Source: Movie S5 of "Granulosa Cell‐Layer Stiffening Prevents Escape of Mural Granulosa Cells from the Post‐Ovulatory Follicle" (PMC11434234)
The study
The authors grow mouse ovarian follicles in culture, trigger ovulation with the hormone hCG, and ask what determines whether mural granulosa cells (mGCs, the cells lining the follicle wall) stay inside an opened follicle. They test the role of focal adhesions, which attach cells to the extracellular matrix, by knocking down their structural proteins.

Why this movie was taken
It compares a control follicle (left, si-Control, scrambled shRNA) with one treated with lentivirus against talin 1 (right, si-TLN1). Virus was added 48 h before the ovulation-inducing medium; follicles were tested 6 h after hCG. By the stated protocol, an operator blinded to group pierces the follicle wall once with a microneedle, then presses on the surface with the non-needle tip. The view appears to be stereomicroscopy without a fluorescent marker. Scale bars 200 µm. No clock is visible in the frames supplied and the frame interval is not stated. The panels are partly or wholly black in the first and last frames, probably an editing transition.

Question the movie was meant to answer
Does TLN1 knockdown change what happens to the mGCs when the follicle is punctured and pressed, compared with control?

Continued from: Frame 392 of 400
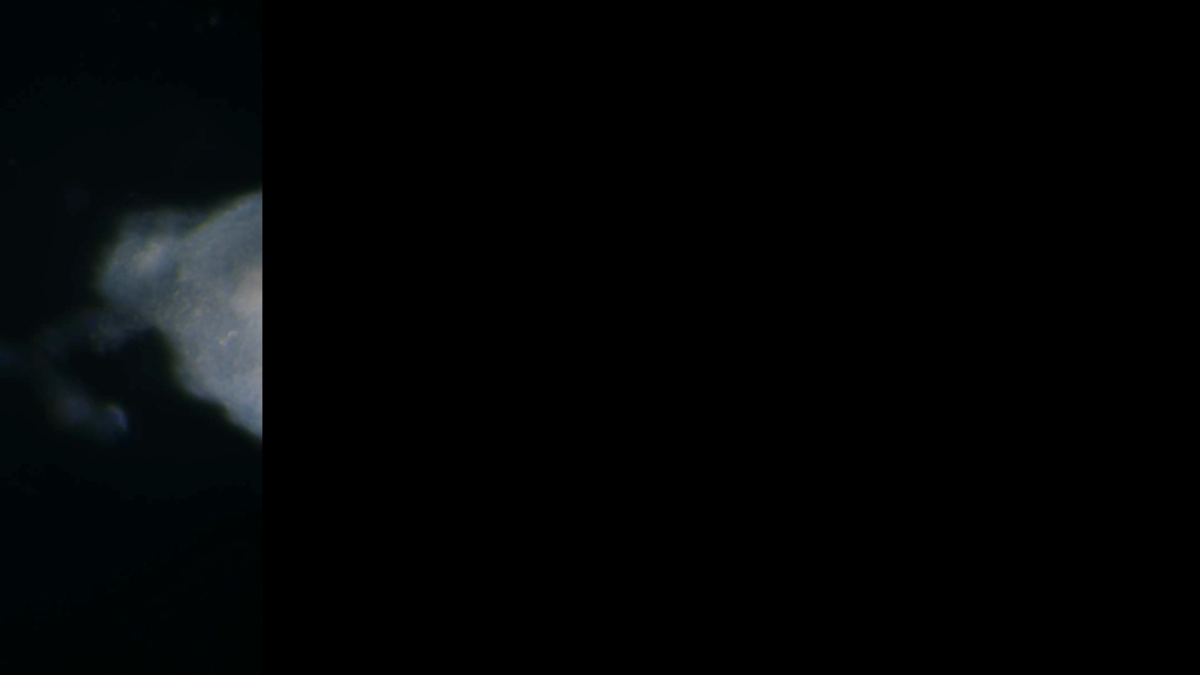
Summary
In a preovulatory follicle, mGCs adhere to one another and to the basal lamina, with theca outside. Talin 1 links integrins to actin, so it should help anchor mGCs to matrix. No clock is shown, so times are frame numbers.

Up to frame 88 both follicles kept their outlines and contents while instruments engaged them. A tool was then driven against each wall and withdrawn, probably the piercing step, and at frames 98–99 both follicles were closed with nothing released. Pressing followed. The talin-depleted follicle let out a wisp almost at once (frames 101–103), whereas the control bulged first and formed a separate lobe only around frames 118–119. By frame 123 more had left after knockdown. The talin-depleted mass stayed out when the tool lifted (frame 224). Renewed pressing flattened the talin-depleted follicle (frame 242), which rebounded (frame 246). The control also returned to a rounded shape by frame 274, with a small lobe outside and its pale patch inside. Later movement changed little in either (frames 291–295). At frame 377 the outlined release was about 340 by 470 µm after knockdown and 165 by 200 µm in the control. The closing wipe added nothing.

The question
Partly. In this pair, more mGCs leave the talin-depleted follicle, and sooner after pressing starts, while the control releases a small lobe. The outlined areas differ about threefold under the tool (frame 201) and five and a half-fold at the end (frame 377); part of that rise comes from a smaller control outline, and neither ratio is a cell count. The probable puncture released nothing visible in either follicle; escape needed pressing. The study's companion movies of vinculin knockdown and of combined vinculin and talin 1 knockdown show the same direction against their own controls, with endpoint outlines also about fivefold apart. Weaker integrin–actin anchorage fits, but with force, hole size, knockdown and panel timing unmeasured, one pair cannot exclude unequal handling or establish the mechanism. The control shows that retention is relative, not absolute.

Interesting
1. Released mGCs stay clumped (frames 123, 224, 292). Cell-cell adhesion may outlast matrix anchorage; N-cadherin junctions are known between granulosa cells [PMC12306970]. The cohesion is clear, its cause is not, since extracellular matrix could also bind them. It is not peculiar to talin loss, because this control's lobe and the clumps pressed from a follicle before hCG in a companion movie also hold together. Stain the masses for N-cadherin and laminin, then repeat pressing with calcium chelation or cadherin blockade.

2. The talin-depleted follicle rebounds after flattening (frames 242–246), and its released cells do not return. Basal lamina and theca may supply elasticity independently of mGC anchorage. I am fairly sure of the recoil and unsure of its source, as remaining mGCs or fluid could contribute. Measure indentation and recovery in both groups, with and without mild collagenase treatment.

3. The control's pale patch stays inside while a lobe leaves (frames 117–377). If it is the cumulus-oocyte complex, forced escape here differs from ovulation, where the complex leaves and most mGCs stay. Incomplete cumulus expansion at 6 h or hole position could explain this. Its identity is only a moderate guess; label oocyte and cumulus, then vary puncture site and time after hCG.

